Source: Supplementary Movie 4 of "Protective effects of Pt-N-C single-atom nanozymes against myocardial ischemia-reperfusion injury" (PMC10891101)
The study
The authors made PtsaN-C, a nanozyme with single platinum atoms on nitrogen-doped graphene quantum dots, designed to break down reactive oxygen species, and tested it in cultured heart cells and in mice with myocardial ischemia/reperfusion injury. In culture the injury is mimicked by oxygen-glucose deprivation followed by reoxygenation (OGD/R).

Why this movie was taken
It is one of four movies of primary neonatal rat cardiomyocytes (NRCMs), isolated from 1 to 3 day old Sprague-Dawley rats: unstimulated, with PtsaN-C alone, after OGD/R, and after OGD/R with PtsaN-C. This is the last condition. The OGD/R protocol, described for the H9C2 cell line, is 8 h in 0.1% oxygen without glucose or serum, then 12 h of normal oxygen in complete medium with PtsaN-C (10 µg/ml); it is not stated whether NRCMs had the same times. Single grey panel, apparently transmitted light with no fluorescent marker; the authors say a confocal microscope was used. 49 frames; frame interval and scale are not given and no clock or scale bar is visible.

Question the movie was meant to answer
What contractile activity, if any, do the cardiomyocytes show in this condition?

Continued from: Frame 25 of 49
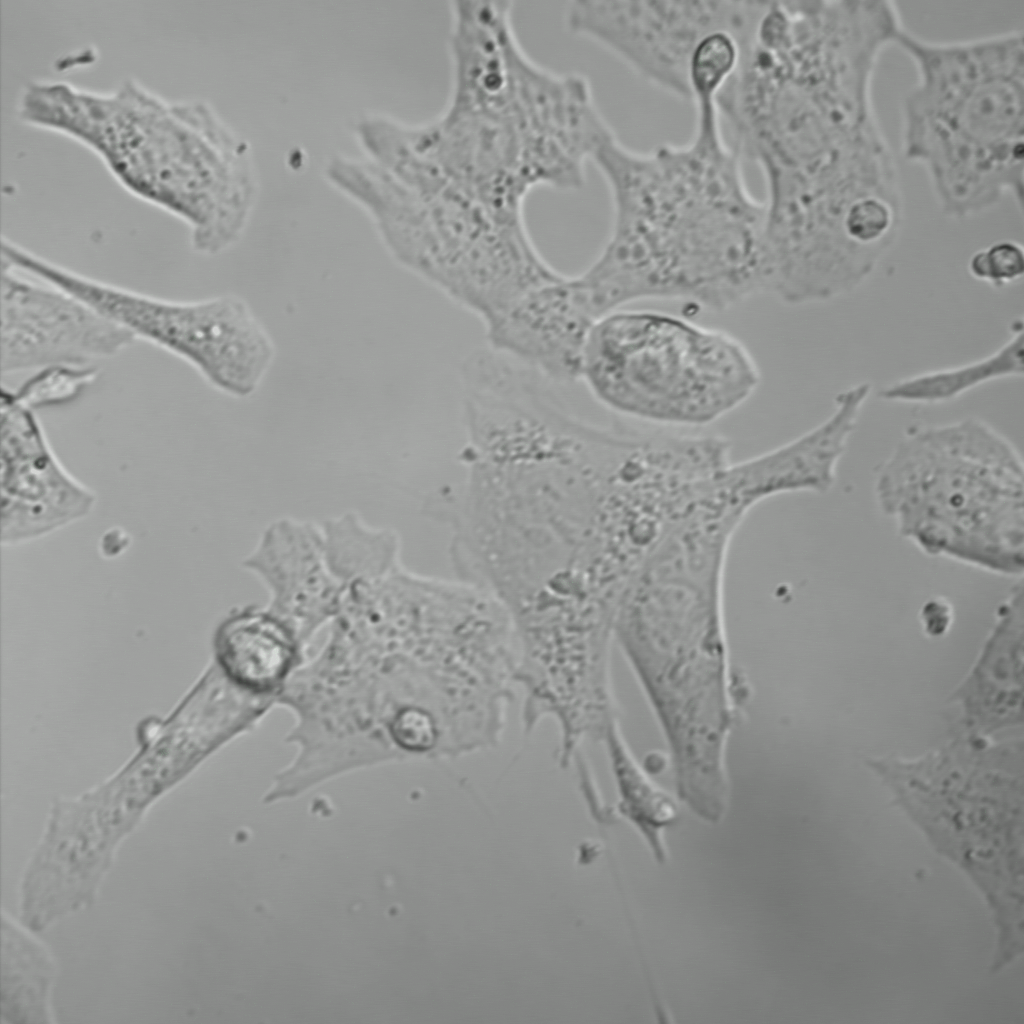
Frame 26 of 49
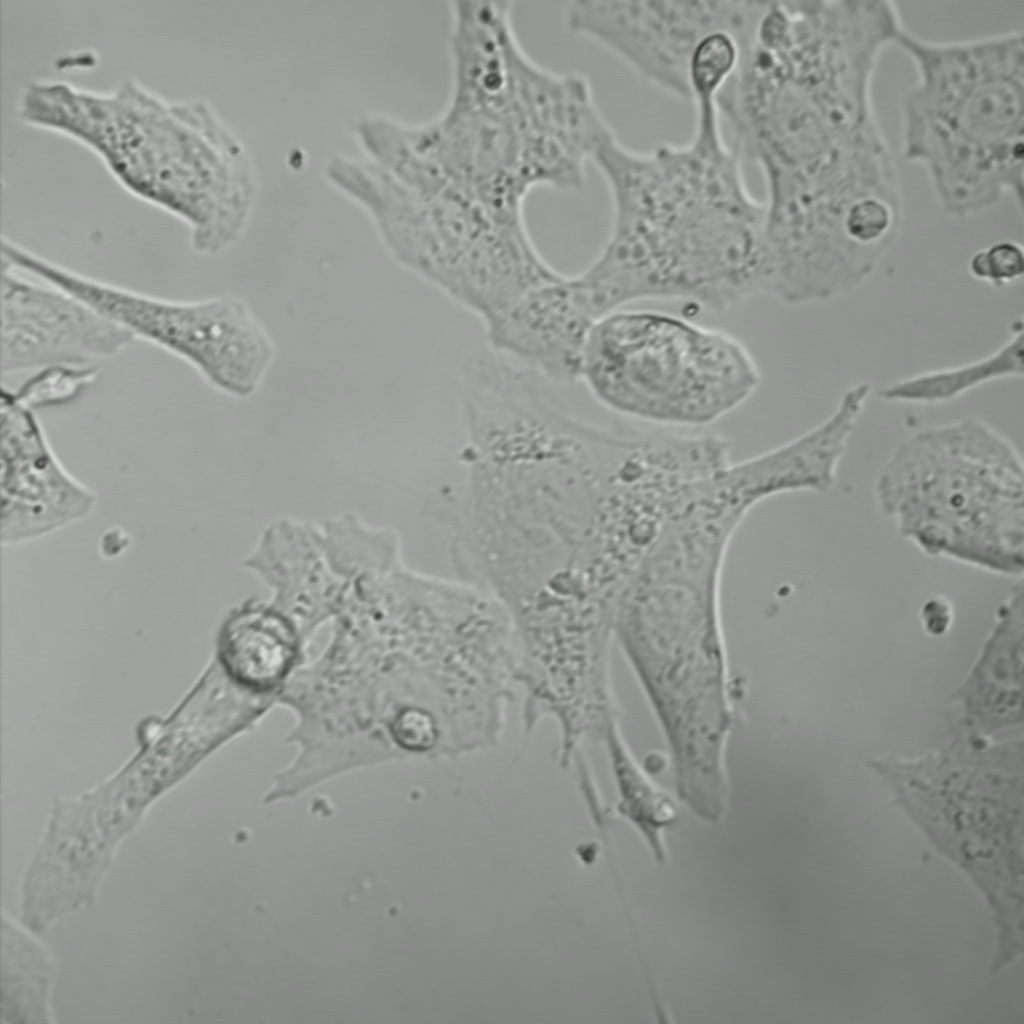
The elongated cell relaxes again, and this recoil confirms the smaller movement at frame 25 as a second contraction. Its rounded body moves back toward the spread neighbour and the slit between them widens, as it did after the first twitch. Both beats recoil within one frame interval, so calcium removal and cross-bridge release still appear effective, with elastic structures probably restoring length. The peak may fall between frames, so the smaller displacement need not mean a weaker beat.

The neighbour's dark granule and a curved structure near the slit return at least as far as the rounded body, while its lower round inclusion and outer margins stay put. Its interior therefore deforms locally. Passive pulling alone would usually fade with distance from the elongated cell, so the neighbour may contribute force, but uneven stiffness could produce the same pattern.

The central and upper groups remain still. Two beats 14 frames apart suggest slow automaticity, and a third near frame 39 would support it.

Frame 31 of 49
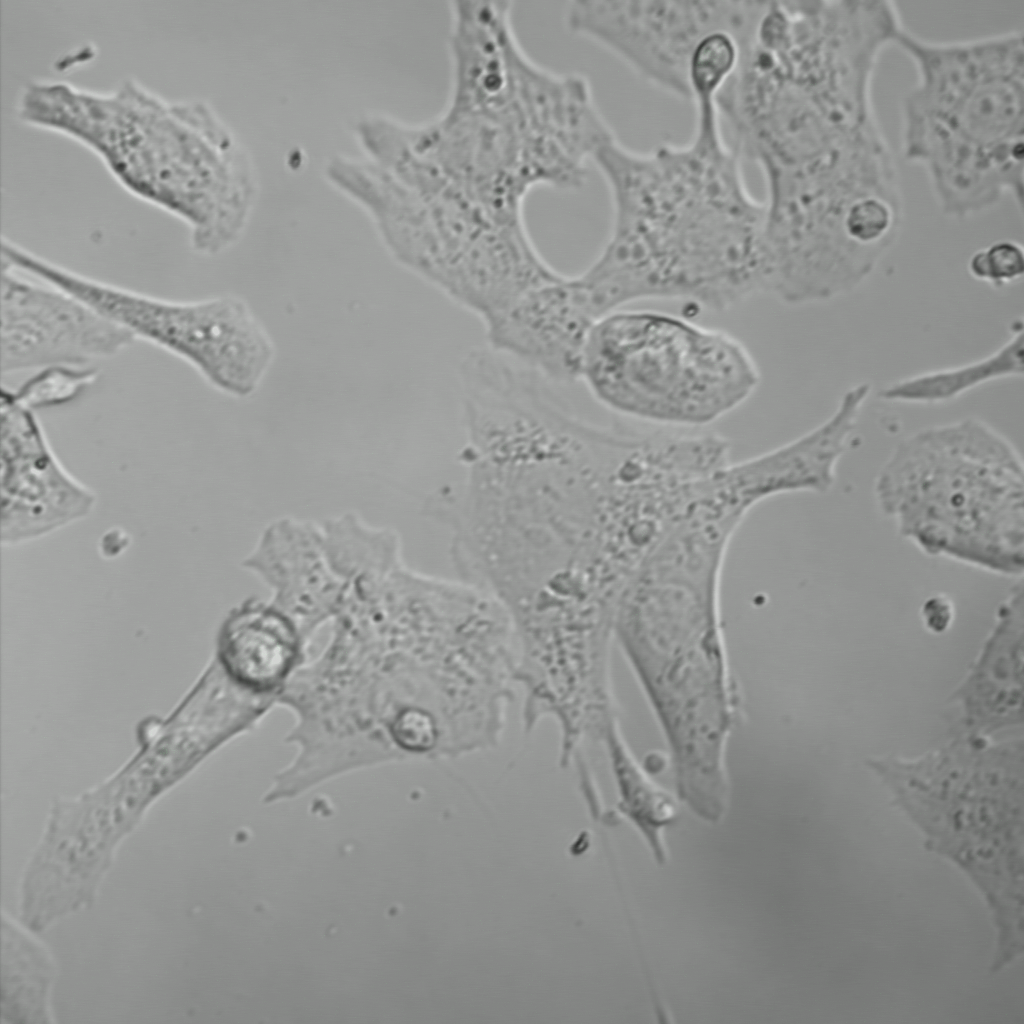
The elongated cell is back in diastole and stays relaxed through frame 31. Its rounded body and the slit beside the spread neighbour hold their recovered positions, and the neighbour's dark granule stays put too, so recoil was essentially complete by frame 26. After two contractions the pair shows no visible stepwise shortening, which suggests that cross-bridges still detach and diastolic calcium is not building up enough to cause obvious contracture, though neither is measured.

This quiet period is expected if the cell fires about every 14 frames, but it does not yet test that rhythm, because the first pause lasted longer. It does argue against a rapid burst of beats following the second twitch, unless brief beats fell between frames.

The central and upper groups again show no shortening or delayed response. Loose particles drift and tumble beside the long central cell while its margin stays fixed, so that motion is in the medium and not contractile.

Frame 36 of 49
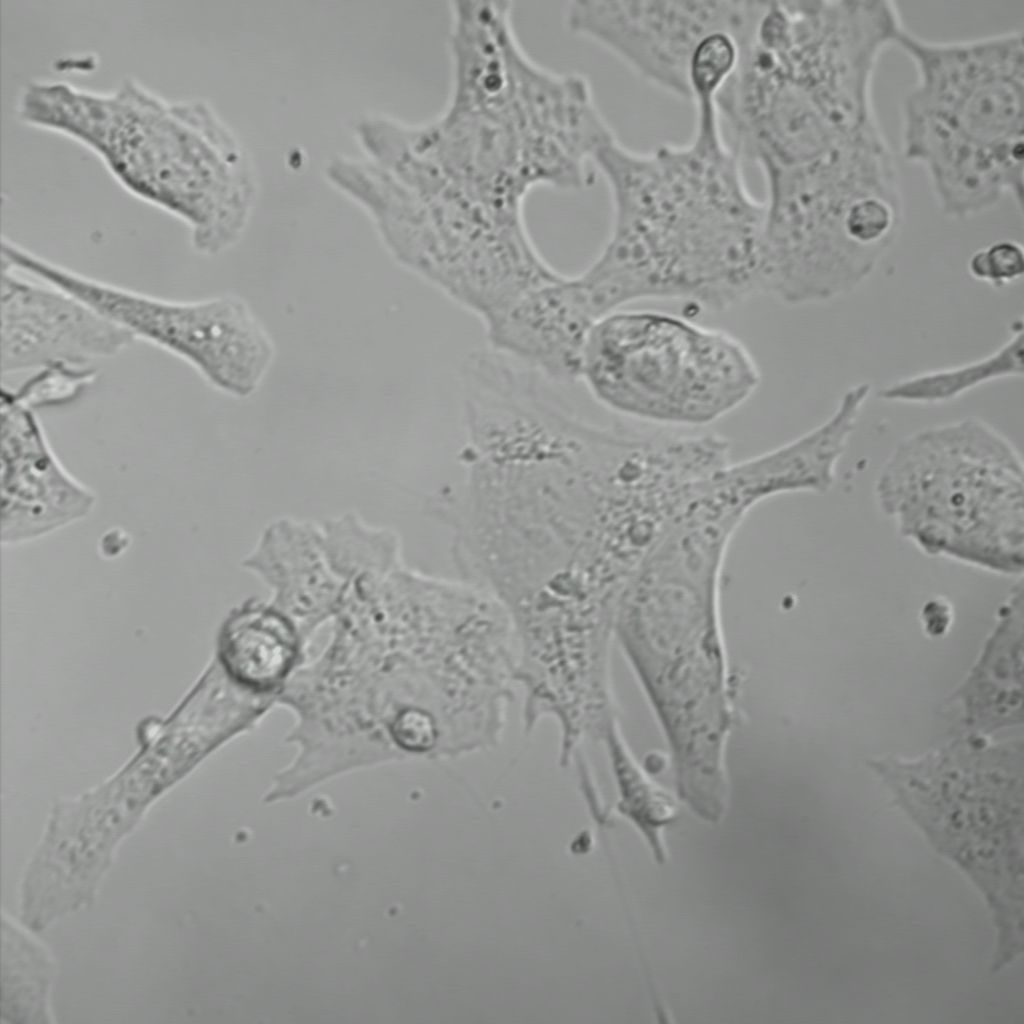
The elongated cell is still in diastole, with no third contraction through frame 36. Its rounded body, the slit and the spread neighbour's dark granule stay in their relaxed positions in every frame. This rest has now lasted ten frames after the second recoil, and the first pause ran to about twelve, so the silence still fits slow firing and the beat expected near frame 39 remains the real test.

If the cell is pacing itself, the wait is probably set by how slowly its membrane drifts toward threshold, or how slowly the sarcoplasmic reticulum refills until it releases calcium spontaneously. The two quick recoils make a failure to relax a less likely cause.

The central and upper groups again keep their margins and granules in place. A small free particle wanders away from the long central cell while that cell's edge stays fixed, so time is passing and the cells' stillness is genuine at this sampling.

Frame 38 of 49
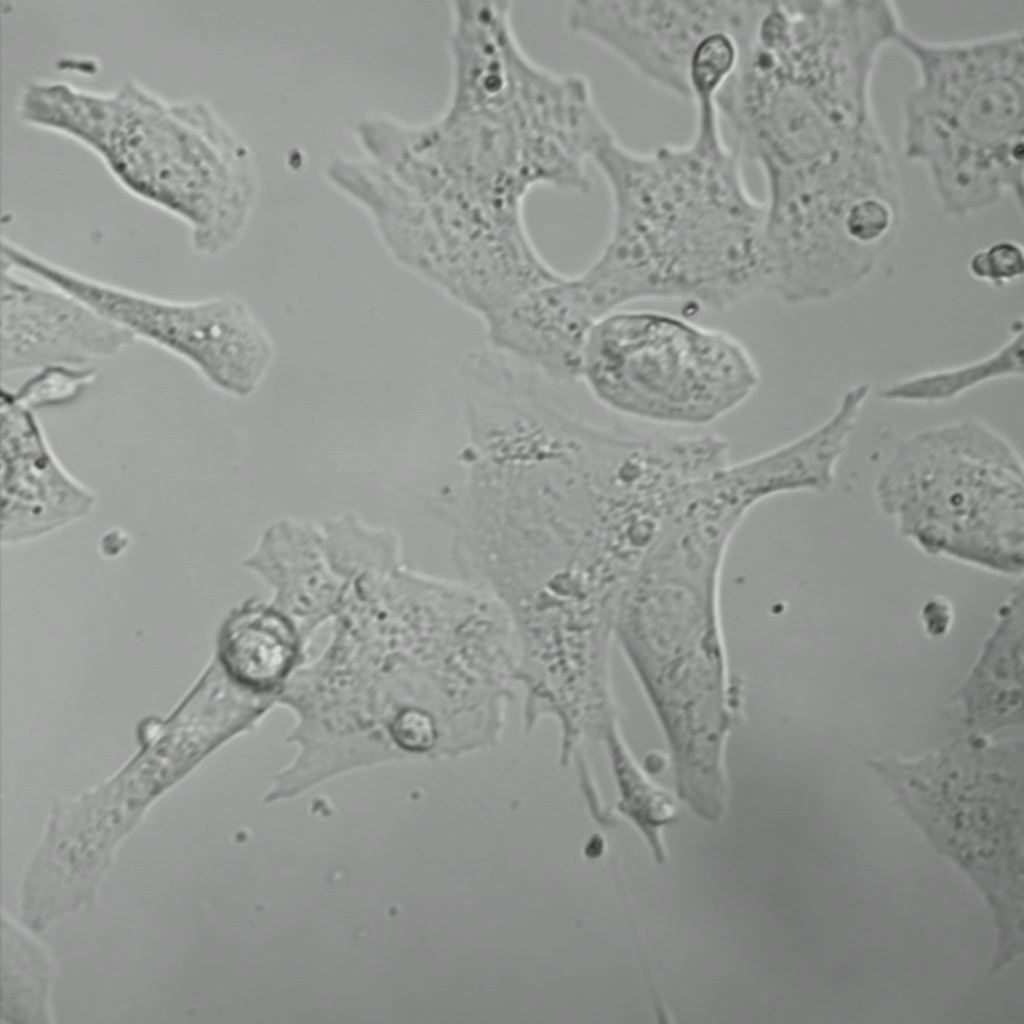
The elongated cell is still in diastole through frame 38. Its rounded body, the slit and the spread neighbour's dark granule stay at their relaxed positions, with no shift beyond frame-to-frame flicker. It has now been at rest for twelve frames since its second recoil, as long as the pause between the first two beats. If a steady pacemaker drift or sarcoplasmic reticulum refilling sets the interval, the next calcium release should be imminent. The lack of any early or partial shortening fits an abrupt, threshold-like trigger, but it cannot show that one is coming.

The central and upper groups remain still. The long central cell keeps its nucleus and edge in place while free particles beside it and a loose fragment near its lower end are displaced. That displacement probably reflects drift in the medium, since the nearby cell borders do not move with it.

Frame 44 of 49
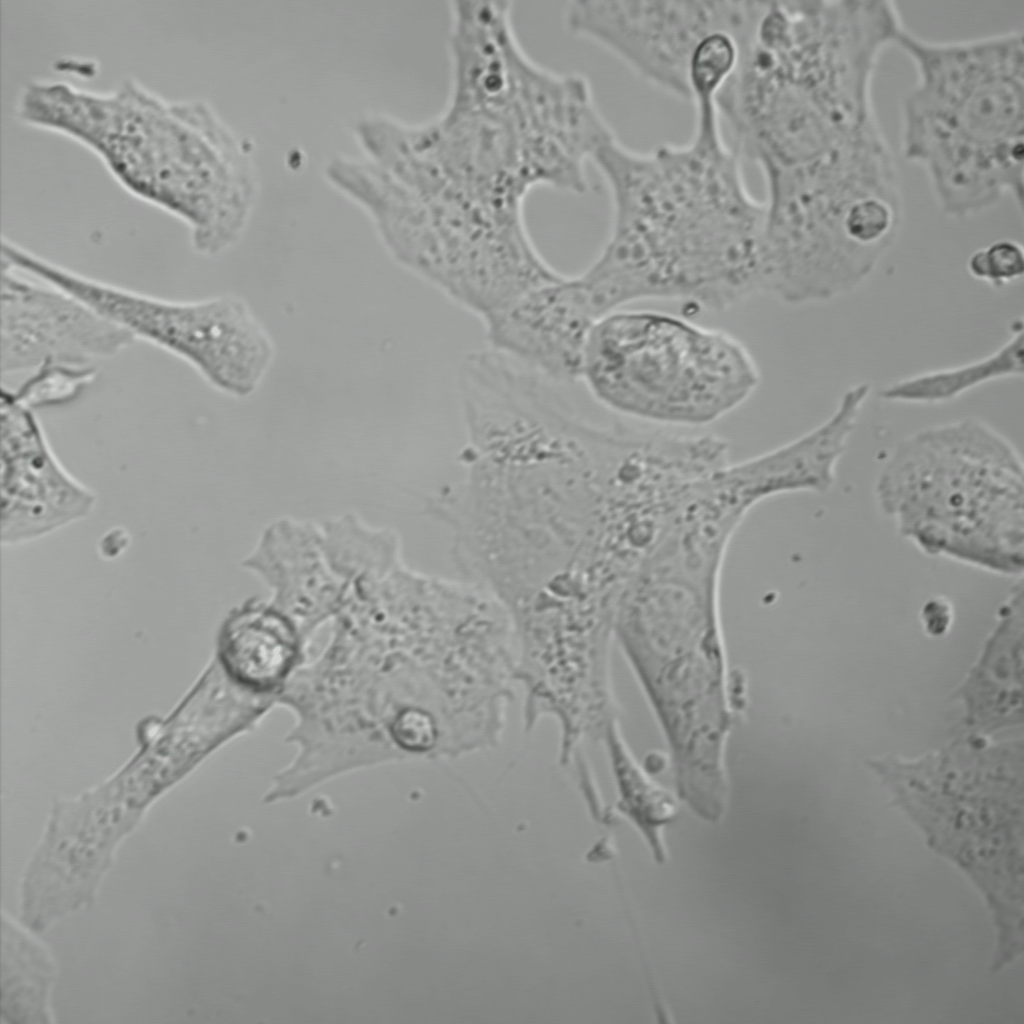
The elongated cell does not deliver the third contraction predicted near frame 39. Its rounded body and the slit beside the spread neighbour stay at their relaxed positions through frame 44, 19 frames after the second contraction, whereas the first two were 14 apart. My suggestion that another calcium release was imminent is therefore not borne out, and the case for a regular rhythm weakens.

Either the cell fires irregularly, or a brief beat fell between frames, which is plausible because each twitch filled only one. Irregular firing could come from chance sarcoplasmic reticulum calcium release or from a membrane that drifts unreliably toward threshold; whether injury contributes cannot be judged here. The relaxed length is still kept, so there is no sign of contracture.

The central and upper groups stay quiet too. Loose particles and the fragment below the central group shift and turn while nearby cell edges hold, so that motion is still not contractile.

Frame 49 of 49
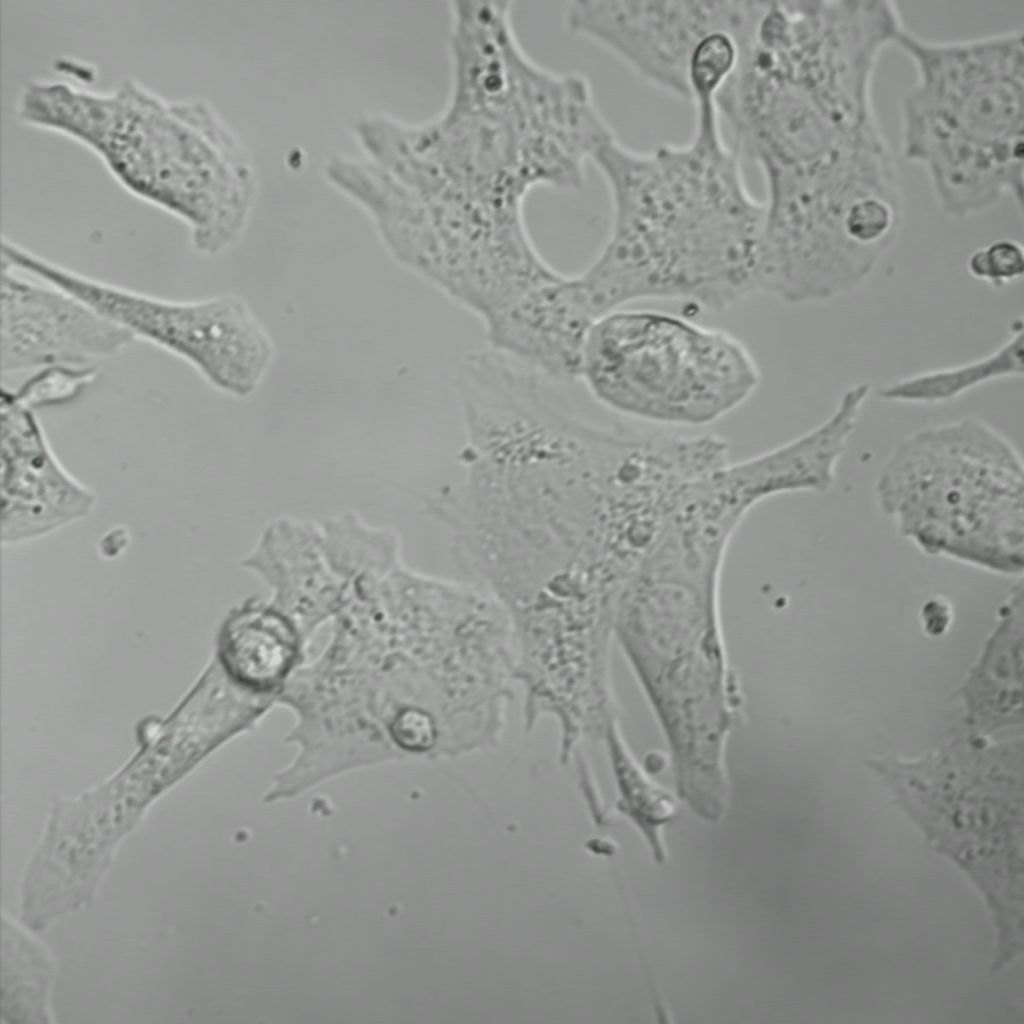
The elongated cell ends the movie relaxed, with no third twitch in the 24 frames after its second contraction. Its rounded body and the slit beside the spread neighbour hold their resting positions. The earlier 14-frame interval therefore gives no support for a regular pacemaker, although a brief beat could still have fallen between frames. Irregular calcium release or unreliable drift toward threshold remains plausible.

The central and upper groups also stay still while free particles wander and the loose fragment below them turns. The brief comb-like break-up at frame 47 crosses both cells and loose debris, so it is probably a scanning or video fault and not a quiver.

The movie thus shows two reversible contractions in one cell, perhaps shared by its neighbour, and no visible beating elsewhere. Contraction and relaxation evidently survive locally in this condition, but how much PtsaN-C preserved can be judged only against the untreated OGD/R and unstimulated cells.

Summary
Neonatal cardiomyocytes can beat on their own: spontaneous depolarisation or calcium release makes the myofibrils shorten, and calcium removal lets them relax. Most cells here stay spread and attached but mechanically quiet for all 49 frames. One elongated cell is the exception. It rests through frame 10, then shortens at frame 11, when its rounded body moves toward its anchored far tip and the slit beside the spread neighbour stretches. By frame 12 it has recoiled. A smaller contraction at frame 25 recoils by frame 26, and no further twitch is visible through frame 49. Each recoil restores the resting position, so contraction remains reversible and there is no visible lasting contracture. Force reaches the neighbour, which is at least deformed and may also contract. The 14-frame interval did not recur by frame 39, so I found no evidence of a regular pacemaker. Calcium, ATP and reactive oxygen species were not measured, so the mechanism behind this activity is inferred.

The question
The movie answers the question partly. At least one cell, or a coupled pair, contracts twice and relaxes each time (frames 10 to 12 and 24 to 26). The central and upper groups show no visible beating. Contractile activity therefore survives in this condition, but it is sparse, local and without a demonstrated rhythm. Each displacement fills one frame, so beats between frames could be missed, and the unknown interval prevents a rate in beats per minute. Some quiet cells may be fibroblasts. This movie alone cannot show whether PtsaN-C preserved the activity; that needs the OGD/R and unstimulated movies, with more fields counted.

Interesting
1. The spread neighbour may contract too. At frame 25 its dark granule moves at least as far as the rounded body, which simple pulling would not readily explain. My confidence is low to moderate, since uneven stiffness could do the same. Faster calcium imaging with traction force microscopy, then gap-junction block, would separate coupling from dragging.

2. The rounded body may not be the elongated cell's own thick region. It could be a rounded cell, injured or poorly spread, that is carried along or even generates the force. The movement is clear, but the motor's identity is uncertain. Membrane and nuclear dyes, with alpha-actinin staining afterward, would identify it.

3. Touching cells in the central and upper groups stay silent. They may be fibroblasts, or myocytes that are not firing or have weak calcium release. Confidence in their silence is moderate at this sampling; confidence in its cause is low. Electrical pacing during calcium imaging, then troponin and vimentin staining, would distinguish these.

